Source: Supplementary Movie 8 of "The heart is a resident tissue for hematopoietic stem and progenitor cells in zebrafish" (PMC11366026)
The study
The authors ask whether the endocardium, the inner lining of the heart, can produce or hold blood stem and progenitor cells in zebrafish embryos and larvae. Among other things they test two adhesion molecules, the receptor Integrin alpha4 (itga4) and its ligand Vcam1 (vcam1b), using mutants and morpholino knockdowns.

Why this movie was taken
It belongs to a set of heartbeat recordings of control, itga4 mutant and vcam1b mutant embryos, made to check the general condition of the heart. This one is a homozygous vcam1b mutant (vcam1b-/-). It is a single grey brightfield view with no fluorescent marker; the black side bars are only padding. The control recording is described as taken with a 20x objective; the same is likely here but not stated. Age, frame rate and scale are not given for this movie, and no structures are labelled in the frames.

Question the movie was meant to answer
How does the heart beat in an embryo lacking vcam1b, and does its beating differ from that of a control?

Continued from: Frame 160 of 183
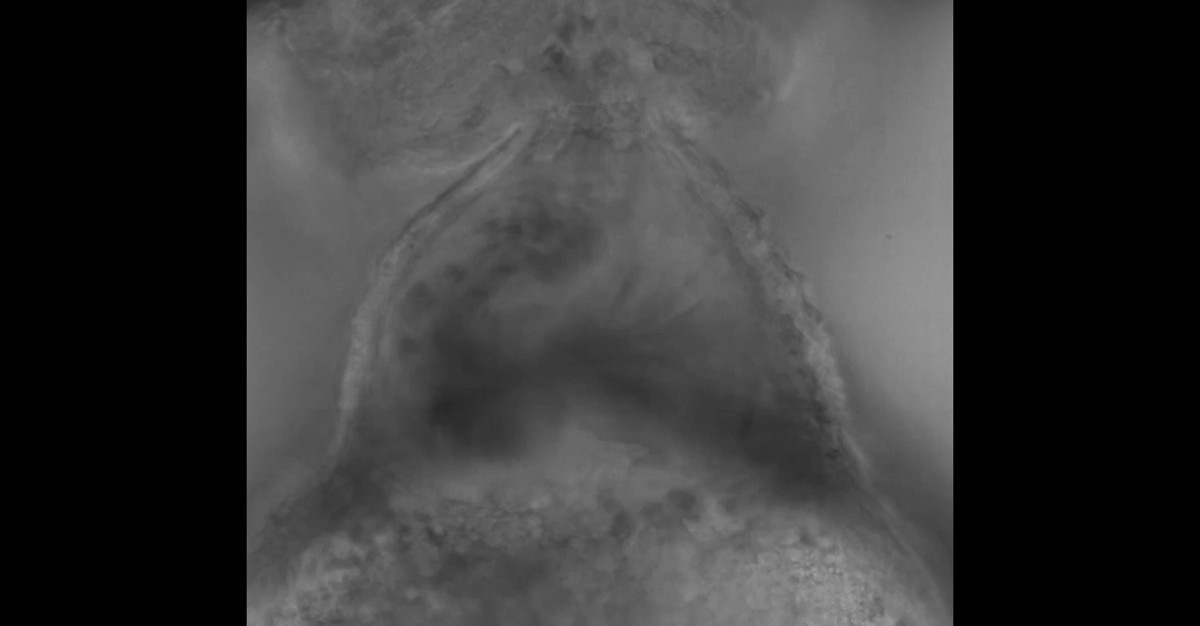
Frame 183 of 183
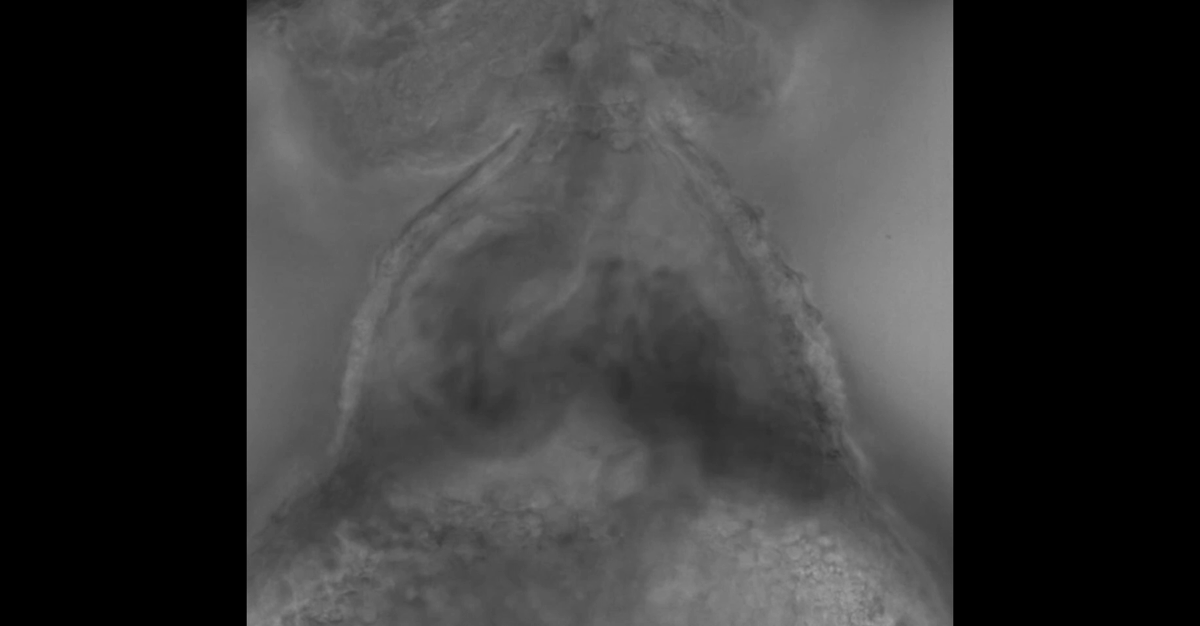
The vcam1b mutant heart ends the recording in mid-systole, still ejecting and refilling in order. Within one frame the full ventricle has lost most of its blood and its yolkward end has pulled headward, while red cells crowd back into the relaxing atrium. A dark smear runs from the ventricle's head end toward the midline, and the bodies headward of the heart, sharp during filling, blur now. Together these fit a fast pulse through the outflow tract, though some backflow cannot be excluded.

In the preceding beat, the ventricle reached its smallest as the atrium packed, then the atrium largely emptied in one frame. The ventricle is now slightly less emptied than four frames ago, so the beat again lasts just over four frames.

Contraction and atrioventricular coupling persist to the end without visible dilation. Gross pump failure is therefore an unlikely cause of any blood stem cell defect in this embryo. Related vcam1a or maternal product might compensate, and subtle differences in rate or output still require the control.

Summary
The vcam1b mutant heart works as a two-chamber pump. Atrial muscle pushes blood through the atrioventricular canal into a relaxed ventricle, which then contracts and ejects while the atrium refills. Chamber names are inferred from position and filling order.

The ventricle was full in frame 1, shrinking in frame 2 and nearly empty in frame 3, as the atrium filled. Atrial emptying refilled the ventricle in frames 4–5. The same order recurred around frames 38, 67, 99, 131 and 160, and at frame 183 the ventricle was again in mid-systole with a filling atrium.

The beat averages 4.1 frames, giving about 44 beats. Ventricle and atrium alternate one to one throughout, and no beat is dropped, since successive beats are only three to five frames apart. Timing changes smaller than about one frame would be hidden. The swing in ventricular and atrial blood content is the same at the end as at the start. The midline outflow path darkens as the ventricle empties, and red cells in the forked vessels headward of the heart are sharp during filling and blurred in systole, so forward flow is pulsed. No progressive dilation or stalled blood appeared.

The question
This movie answers the first half of the question. The heart beats regularly in this embryo, with alternating filling and deep ventricular emptying (frames 1–5, and again at 38, 131 and 183). Zygotic vcam1b is therefore not essential for gross pumping here.

The comparison with control is only partly answered. In the study's other brightfield recordings, judged by file order to be the control and the itga4 mutant, atrium and ventricle also alternate one to one, with similar beat-to-beat regularity. The beat takes about 4.5 frames in the first and 3.7 in the second, so this embryo's 4.1 lies between them if all were filmed at one speed. The movie legends report no visible heartbeat alteration. Frame rates are not given, so beats per minute cannot be compared, and one embryo cannot represent a genotype. Stroke volume, valve leak and mild pericardial enlargement remain unjudged.

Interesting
1. Red cells near the ventricular outflow end are almost resolved during filling (frame 131), while those at the yolkward end blur. The endocardium may therefore meet slow and fast flow in different regions, which could affect where blood progenitors lodge. In modelled zebrafish ventricles the end opposite the outflow has strongly oscillating shear, and rounded cells in the grooves between trabeculae appeared to stay attached (PMC9203006). I am moderately sure of the speed difference here, but the link to lodging is a guess. High-speed imaging of labelled red cells and progenitors with marked endocardium would test it.

2. The ventricle fills faster than it empties. Over all beats, filling takes about a fifth of the cycle, under one frame, and coincides with atrial discharge, while emptying takes about two fifths. Atrial contraction thus probably supplies much of filling. I am moderately confident, because brightness in one part of a chamber is not volume. High-speed volumetric imaging could measure each chamber and detect valve backflow.

3. Pumping persists despite the loss of vcam1b. Related vcam1a, maternal product or a limited cardiac role could explain this, and the movie cannot separate them. Expression analysis, vcam1a/vcam1b double mutants and maternal-zygotic mutants, recorded beside siblings, would test these, while counting endocardial progenitors would show whether adhesion fails while pumping is spared.

